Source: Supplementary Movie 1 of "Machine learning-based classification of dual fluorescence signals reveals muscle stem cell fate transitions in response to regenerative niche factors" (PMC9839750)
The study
The authors film single mouse muscle stem cells (MuSCs) in culture, track them and any progeny with software, and use two fluorescent reporters to test how the niche factors prostaglandin E2 and oncostatin M affect cell fate.

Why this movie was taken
It is cited where the two-reporter system is introduced. MuSCs from Pax7-eGFP mice (GFP: stemness reporter) were infected with a lentivirus expressing mCherry from a ~1400 bp myogenin promoter region (commitment reporter), then seeded at about one cell per laminin-coated, 300 µm wide microwell in a 12 kPa PEG hydrogel. One microwell is shown, in brightfield with a faint red overlay at the start; the file does not say which reporter the red shows, or whether the cell was treated. Fluorescence was enhanced for display. In the study, brightfield was taken every 5 min and fluorescence every 20 min for 72 h; this clip has no clock or scale bar, so its exact interval and span are unsure.

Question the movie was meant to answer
How do a single MuSC and any progeny behave over time, and does the reporter signal change?

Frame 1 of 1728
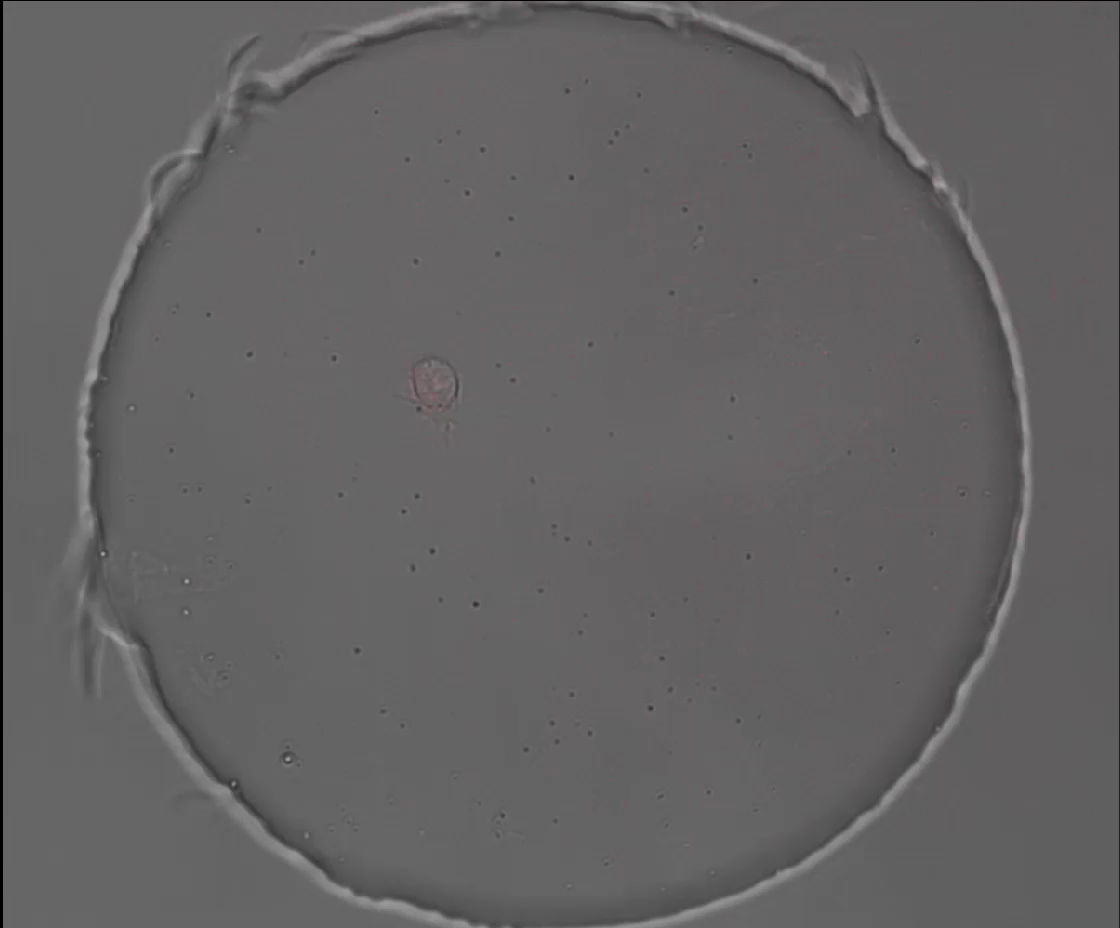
A single muscle stem cell sits on laminin at the floor of a soft hydrogel microwell, cut off from the myofibre, basal lamina and neighbours that hold it quiescent in muscle. In vivo, Pax7 maintains the stem-cell programme; after injury these cells activate, enter the cell cycle, and give rise to progeny that either keep Pax7 or switch on myogenin, withdraw from the cycle and fuse. Laminin engages integrins, probably α7β1, and the 12 kPa gel approximates muscle stiffness, so the cell can grip and pull much as it would in tissue. The two reporters are meant to read this choice, Pax7-eGFP for stemness and myogenin-promoter mCherry for commitment, while the well keeps any progeny traceable to one founder.

At present the founder is alone and still compact, roughly 15 µm across judged against the 300 µm well, with fine projections at one side and a small trailing fragment that suggest it has begun to adhere and probe the laminin. Weak fluorescence fills its body. Because the file does not name the reporter, and the display was enhanced, this could be either reporter or autofluorescence, so it cannot yet be read as stemness or commitment.

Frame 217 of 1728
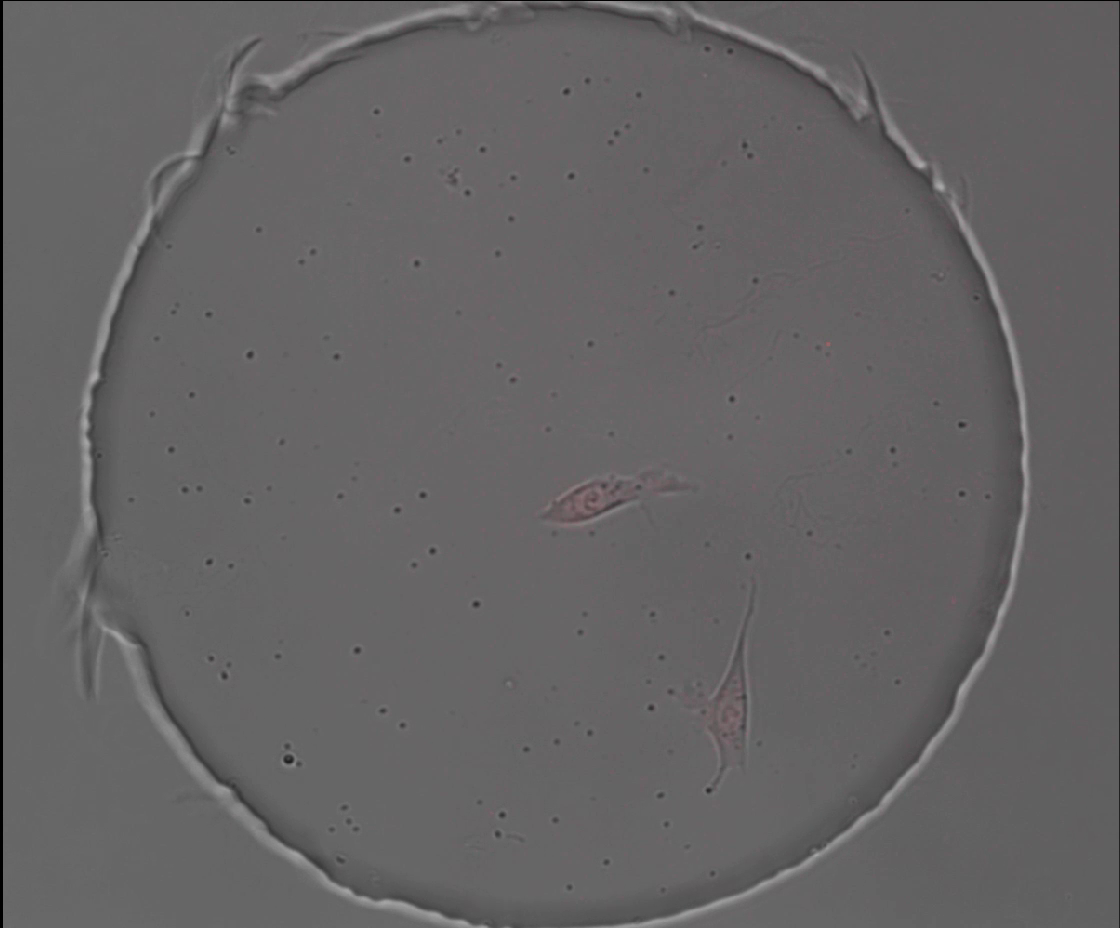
The founder has divided, and both daughters are now highly motile. It first crawled tens of micrometres across the laminin as a teardrop with a thin process, probably its retracting tail. By frame 49 it had drawn in its projections and become a smooth sphere, as cells do when they release most adhesions for mitosis. It was still round at 55, and two small cells sat side by side by 58.

Reporter signal comes and goes because it is sampled every eighth frame. If that is the study's 20 min fluorescence interval, each frame is 2.5 min, the clip spans 72 h, and cleavage came about 2.4 h in. In fibre culture, activated satellite cells make their first observed division at any time from 24 to 48 h after harvest (PMC3157006), so this founder was probably already activated and well into its cycle.

The daughters then separated, one reaching the well wall, and each alternates between compact and stretched spindle shapes. This fits cycles of integrin adhesion, actin protrusion and myosin-driven tail retraction, as in other migrating myoblasts. They remain apart and unfused.

Both daughters now carry similar weak signal, giving no evidence of divergent fates.

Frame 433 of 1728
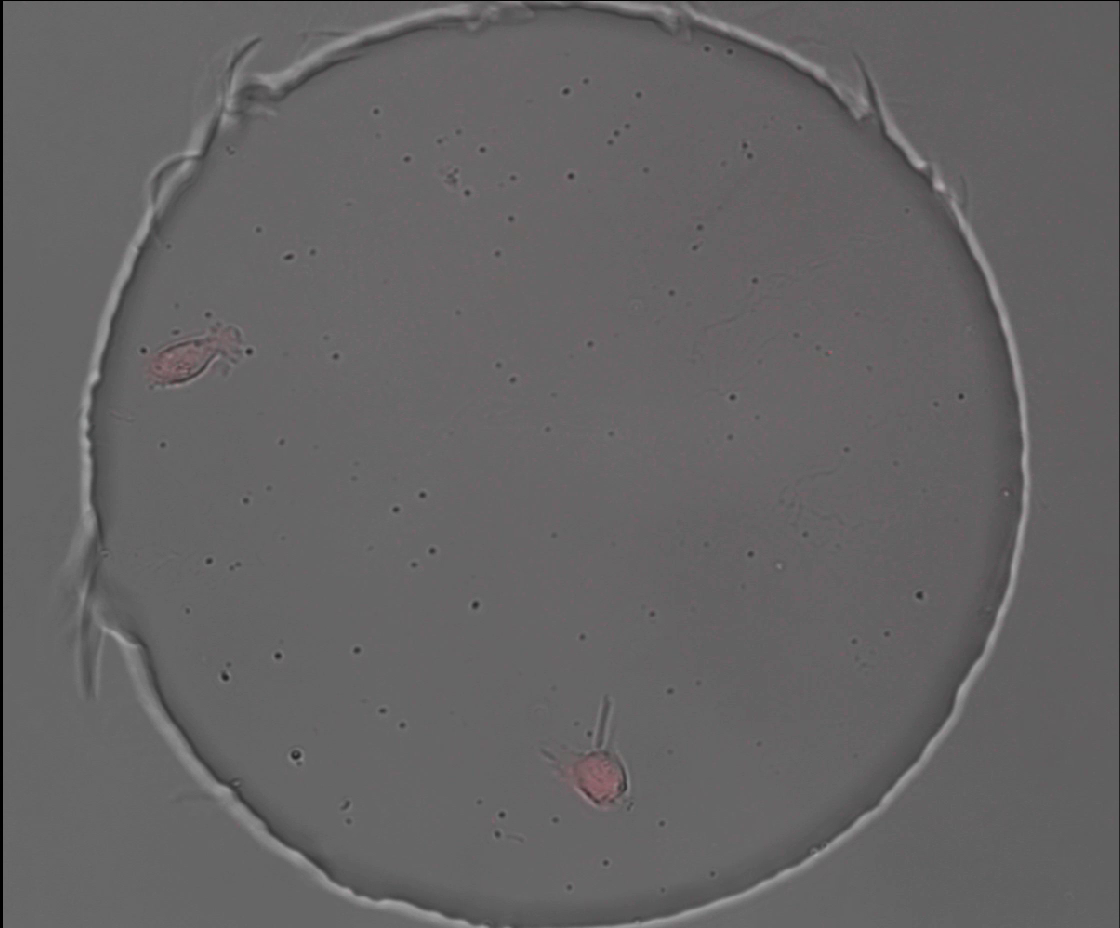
The two cells are patrolling the well as independent migrants and have not divided again. They met near mid-well around frames 238–247, overlapped briefly and parted by 250 without fusing. Only afterwards did one round up while the other flattened into a spindle. The rounded cell kept small projections and was spread again by 298 with no extra cell beside it, so this was probably a brief loosening of adhesion, not a mitosis. Their overlap makes identity less certain, but one probably crossed the floor and climbed along the opposite wall while the other lingered by the near wall before moving away. On the 72 h timing, the fastest stretches were roughly 60–80 µm/h, plausible for activated MuSCs.

About 16 h have passed since the founder cleaved. In fibre culture, satellite cells average about 10 h between first and second divisions, but some take nearly 18 h (PMC3157006), so these may be in a longer cycle or have paused; motility cannot tell which.

The compact cell looks slightly brighter than its elongated sister, but rounding concentrates signal through a thicker body, so this is not yet evidence of divergent fate.

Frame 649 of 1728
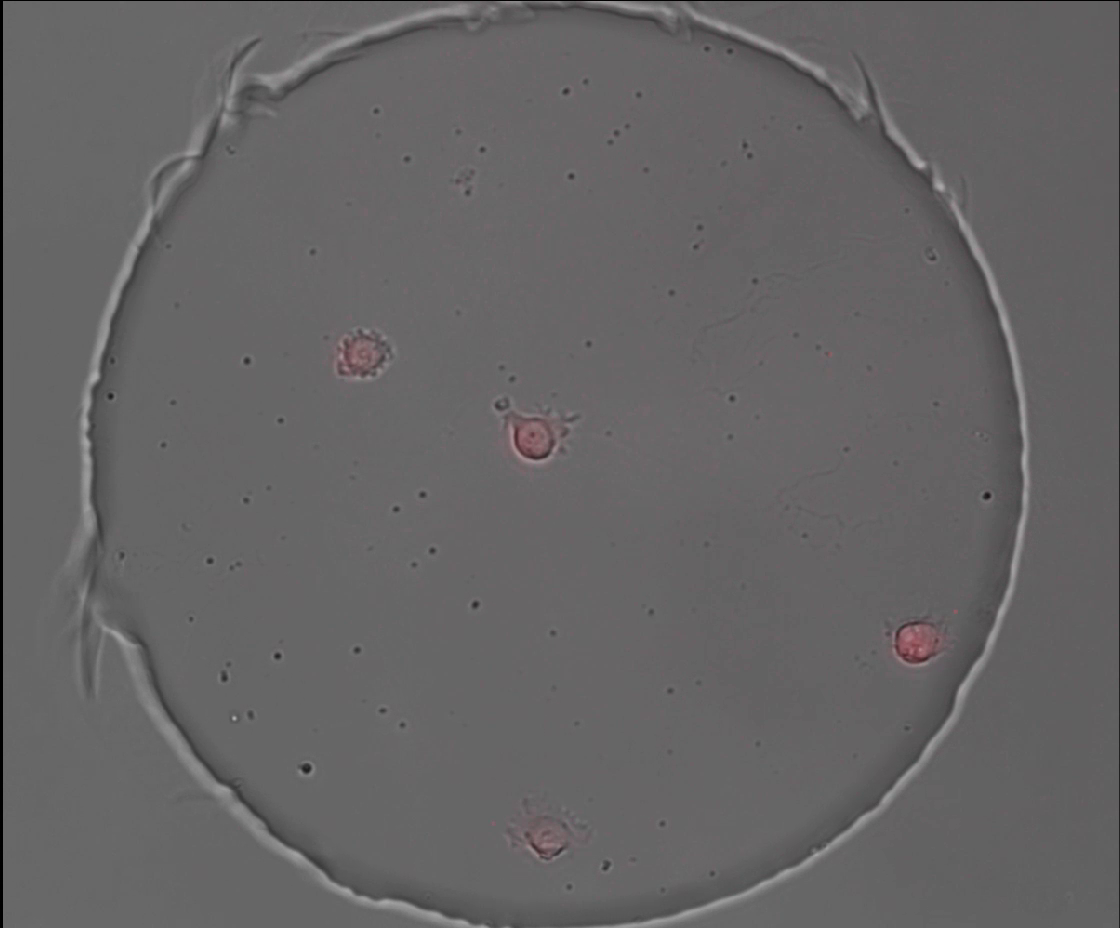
Both sisters have divided again, nearly in synchrony, so one founder is now a clone of four. Both had become smooth spheres by frames 457–460, and they split into tight round pairs at 466 and 469, within about 10 min of each other on the 72 h timing. This second cycle took about 17 h, so they were in a longer cycle and had not withdrawn. Their similar timing probably reflects a shared birth and medium.

The new daughters quickly re-gripped the laminin, separated and resumed roaming, switching between rounded, spiky and stretched forms. None has fused or divided again.

Reporter signal per cell had risen more than twofold between the two divisions, fell by nearly half as each mother split, and has since partly recovered, so the protein is shared between daughters and still being made. It differs modestly among the four: the cells near the centre and right wall, both descended from the brighter sister, have stayed stronger than the other pair, the bottom cell faintest. Dimness in some compact cells suggests more than thickness, perhaps inherited reporter levels, uneven vector expression or diverging state. With the reporter unnamed, fate remains unresolved.

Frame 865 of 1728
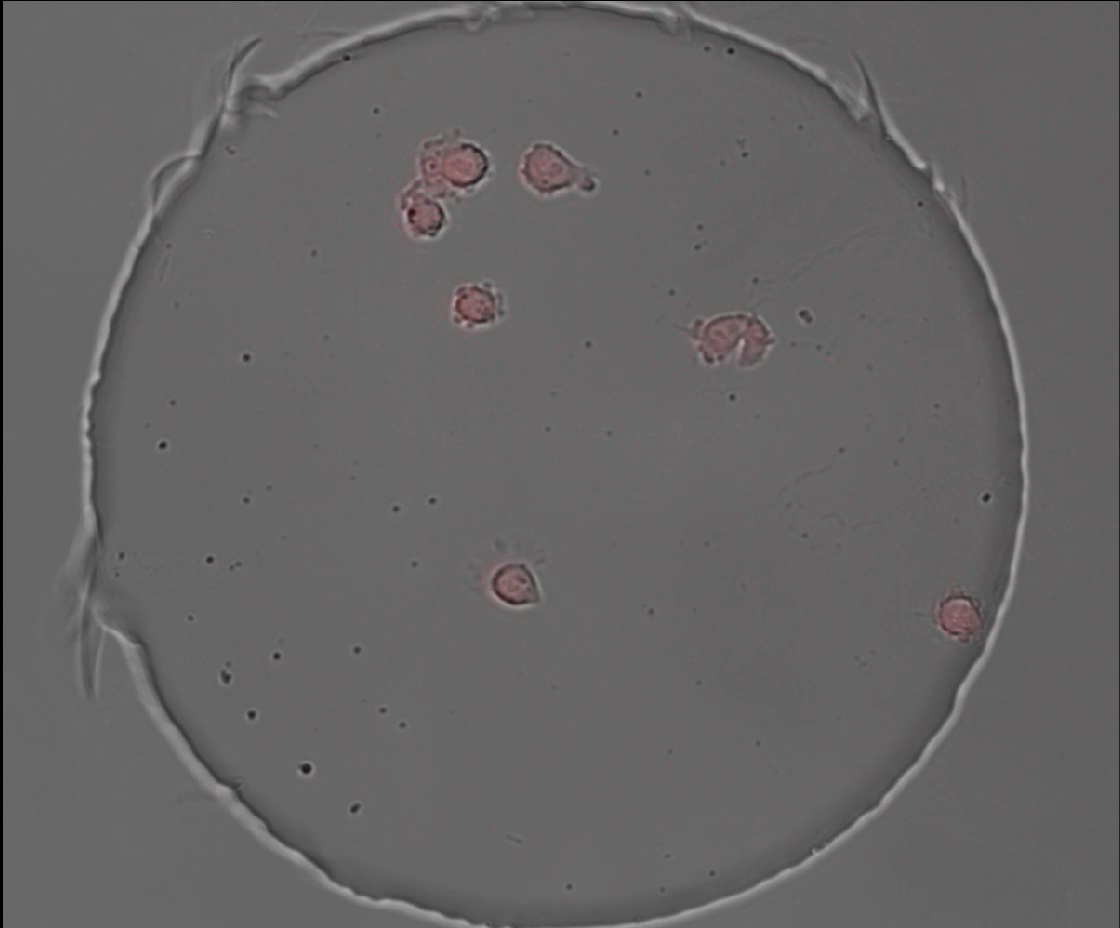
The clone is in its third round of division and has grown from four cells to seven, with no sign of general withdrawal from the cell cycle. The two brighter cells, both daughters of one sister, divided first: each became a smooth sphere by frame 751, and tight pairs appeared at the upper right wall by 757 and at the lower right by 763. On the 72 h timing they cycled in about 12 h, faster than the previous round. One of the dimmer pair, at the upper left, rounded by 841 and had split by 853, about 16 h after its birth; its sister has yet to divide. Cycle length therefore follows family: these cousins keep different clocks in the same medium.

The two-lobed body near the centre was a single ruffled cell shortly before and is probably still one. Contact in the upper-left group reflects roaming and recent division; fusion is not evident.

Cells now glow more evenly, which weakens my suggestion of diverging state. Brighter cells may simply have been larger and nearer mitosis. Myogenin usually accompanies cycle exit, so their prompt division argues against strong commitment, whichever reporter this is.

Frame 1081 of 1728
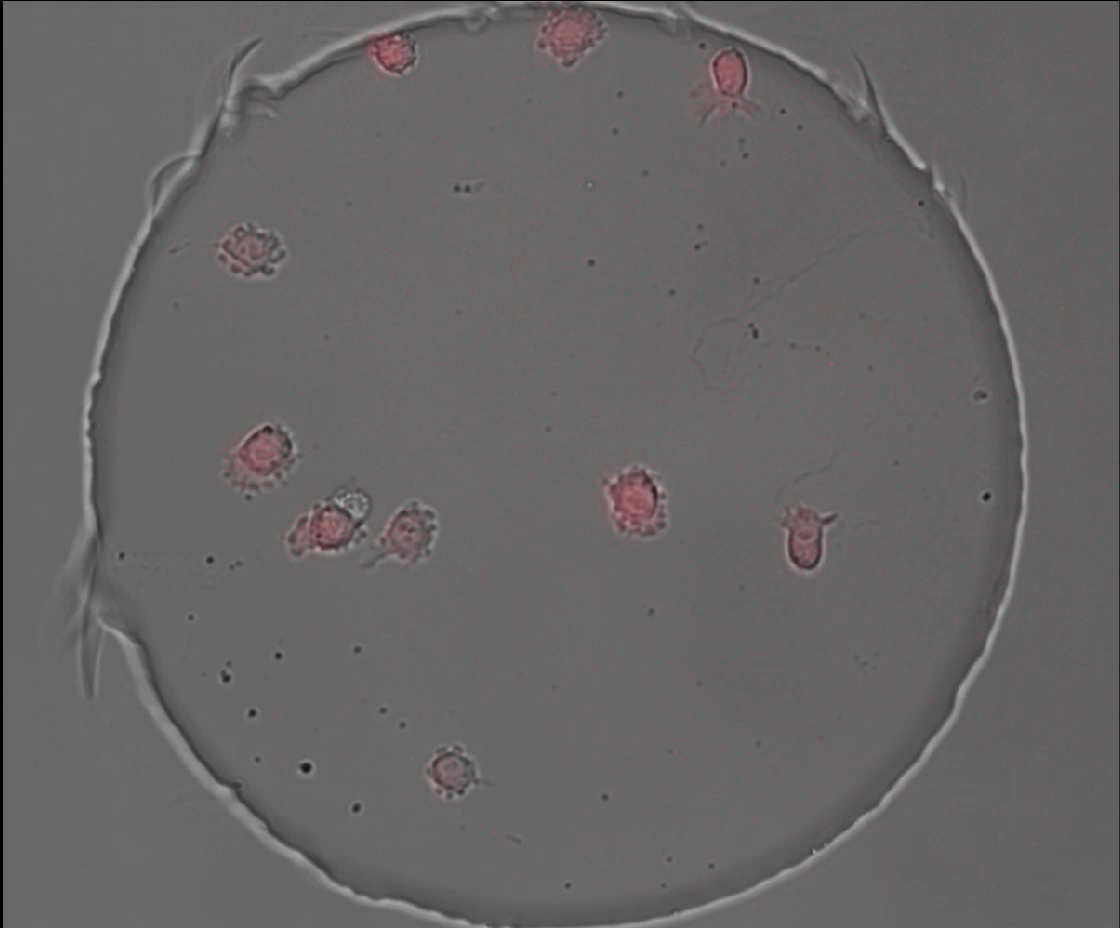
The clone has completed its third round of division, begun a fourth, and lost one cell. Seven cells became eight by frame 919, when a cell at the upper left, probably the last of the four, split after rounding by 907, about 19 h after its birth. A cell right of centre then stopped crawling, shrank by 961 into a dark-edged, strongly signalling sphere about 13 µm across, and blebbed. It still held its signal at 976, but by 979 outline and signal had gone together, leaving a pale granular body. This is best read as death with membrane rupture, the soluble reporter leaking out; the trigger is not visible. A neighbour had picked up the remnant by 1009, and the pale body on one left-hand cell now is probably the same one, carried along.

Three other cells divided: in the upper mid-well by 985, near the bottom by 1021 and at the top wall by 1051, making ten. If their mothers were the earlier-born cells, these cycles took roughly 9–12 h on the 72 h timing.

Daughters scatter without evident fusion. Signal is again uneven, stronger in the centre and upper-left wall cells, but not clearly tied to cycling, so fate remains unresolved.

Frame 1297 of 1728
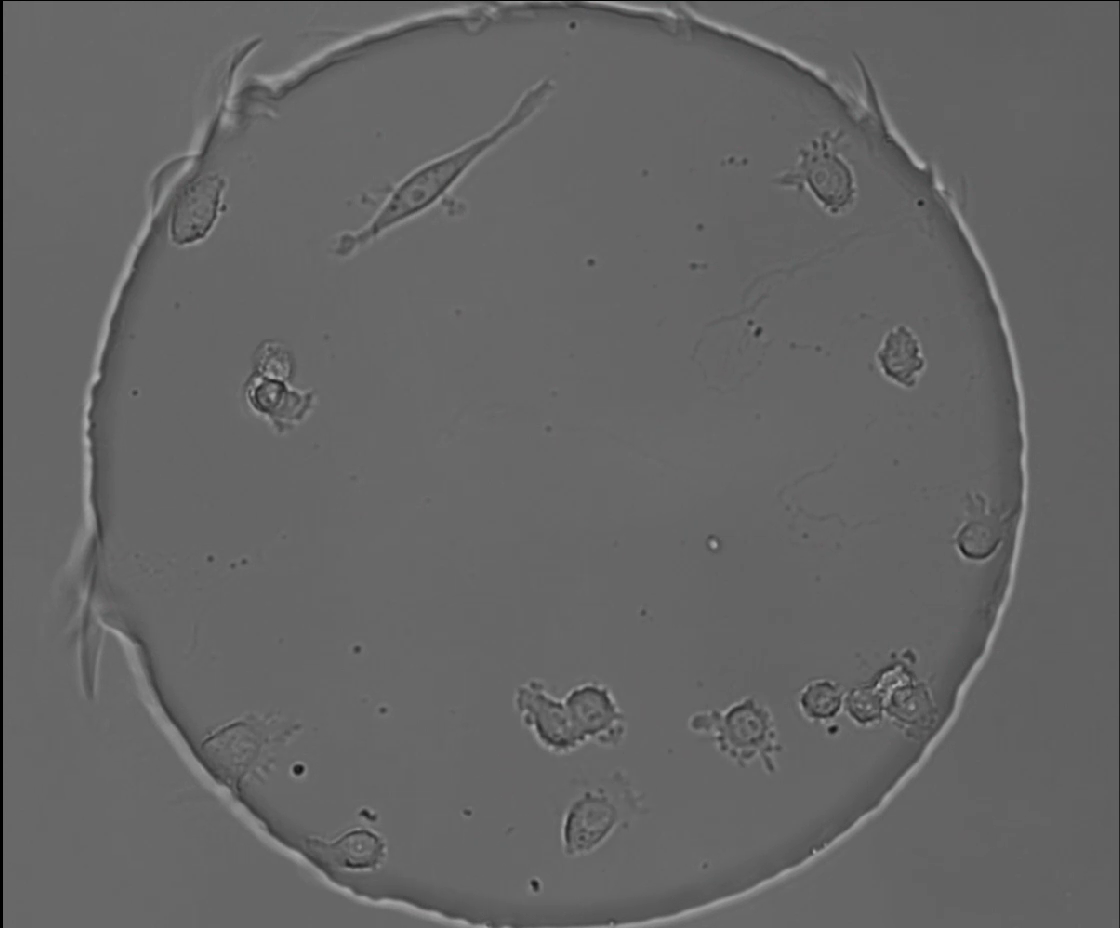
The clone is completing its fourth round of division, growing from ten cells to seventeen in about 9 h on the 72 h timing. One cell split near the left wall by frame 1108; another was caught in cytokinesis at 1117, two smooth, rounded lobes joined at a narrow waist. New pairs followed in the lower mid-well by 1177, at the right wall by 1249 and at the upper left by 1279, so sisters are increasingly out of step. Two touching spheres at the lower right each split by 1288, giving the small round cells and refractile body there now.

One left-wall cell behaved differently. It was a smooth sphere from 1246 to 1258, at least 30 min, then blebbed and re-spread as a single cell by 1276. It may have left mitosis without dividing, though non-mitotic rounding is possible.

One cell has stretched into a spindle roughly 90 µm long, judged against the well. This could be a migratory stretch or early elongation before differentiation; shape alone cannot decide. Touching cells keep separate outlines, so fusion is not evident.

The signal-free remnant of the dead cell, or one like it, still rides on living neighbours. When last sampled, signal remained in essentially all cells, with no clear split into bright and dark lineages.

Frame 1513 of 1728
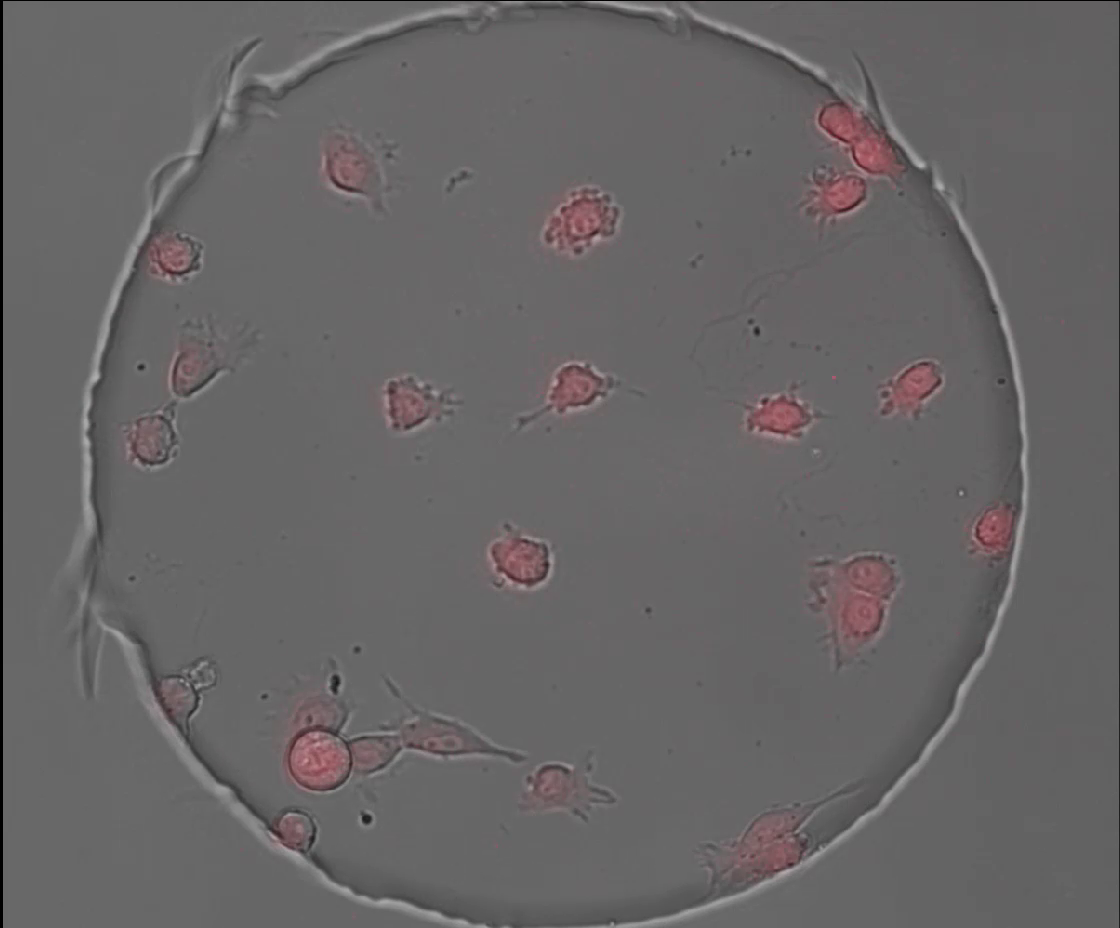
The clone is well into its fifth round of division, rising from seventeen cells to roughly 25 in about 9 h on the 72 h timing. Spheres split at the bottom by frame 1348, at the upper left and right by 1363, near the left wall by 1387, at the upper right wall by about 1432, and probably at the right wall by 1459. Such sustained cycling argues against general commitment.

The bottom pair landed on its neighbours and stayed round, granular and highly refractile for over an hour with strong signal before two ordinary small cells sat there at 1381. Brilliance therefore marks cells raised off the laminin and blebbing, with membranes still intact, not necessarily death. The refractile mass near the lower-left wall at 1471–1480 fits the same pattern: a sphere preceded it, it kept its signal, and it flattened by 1483. Nearby, another cell is now a smooth sphere about 20 µm across, in which a straight bar at 1510 resembled a metaphase plate.

The long spindle had shortened by 1309, which favours a migratory stretch over early differentiation. Neighbours link end to end and part again; fusion is not evident.

All cells retain signal, but cells toward the right wall are often brighter than those on the left. That may reflect lineage, cell thickness or uneven illumination, so fate remains unresolved.

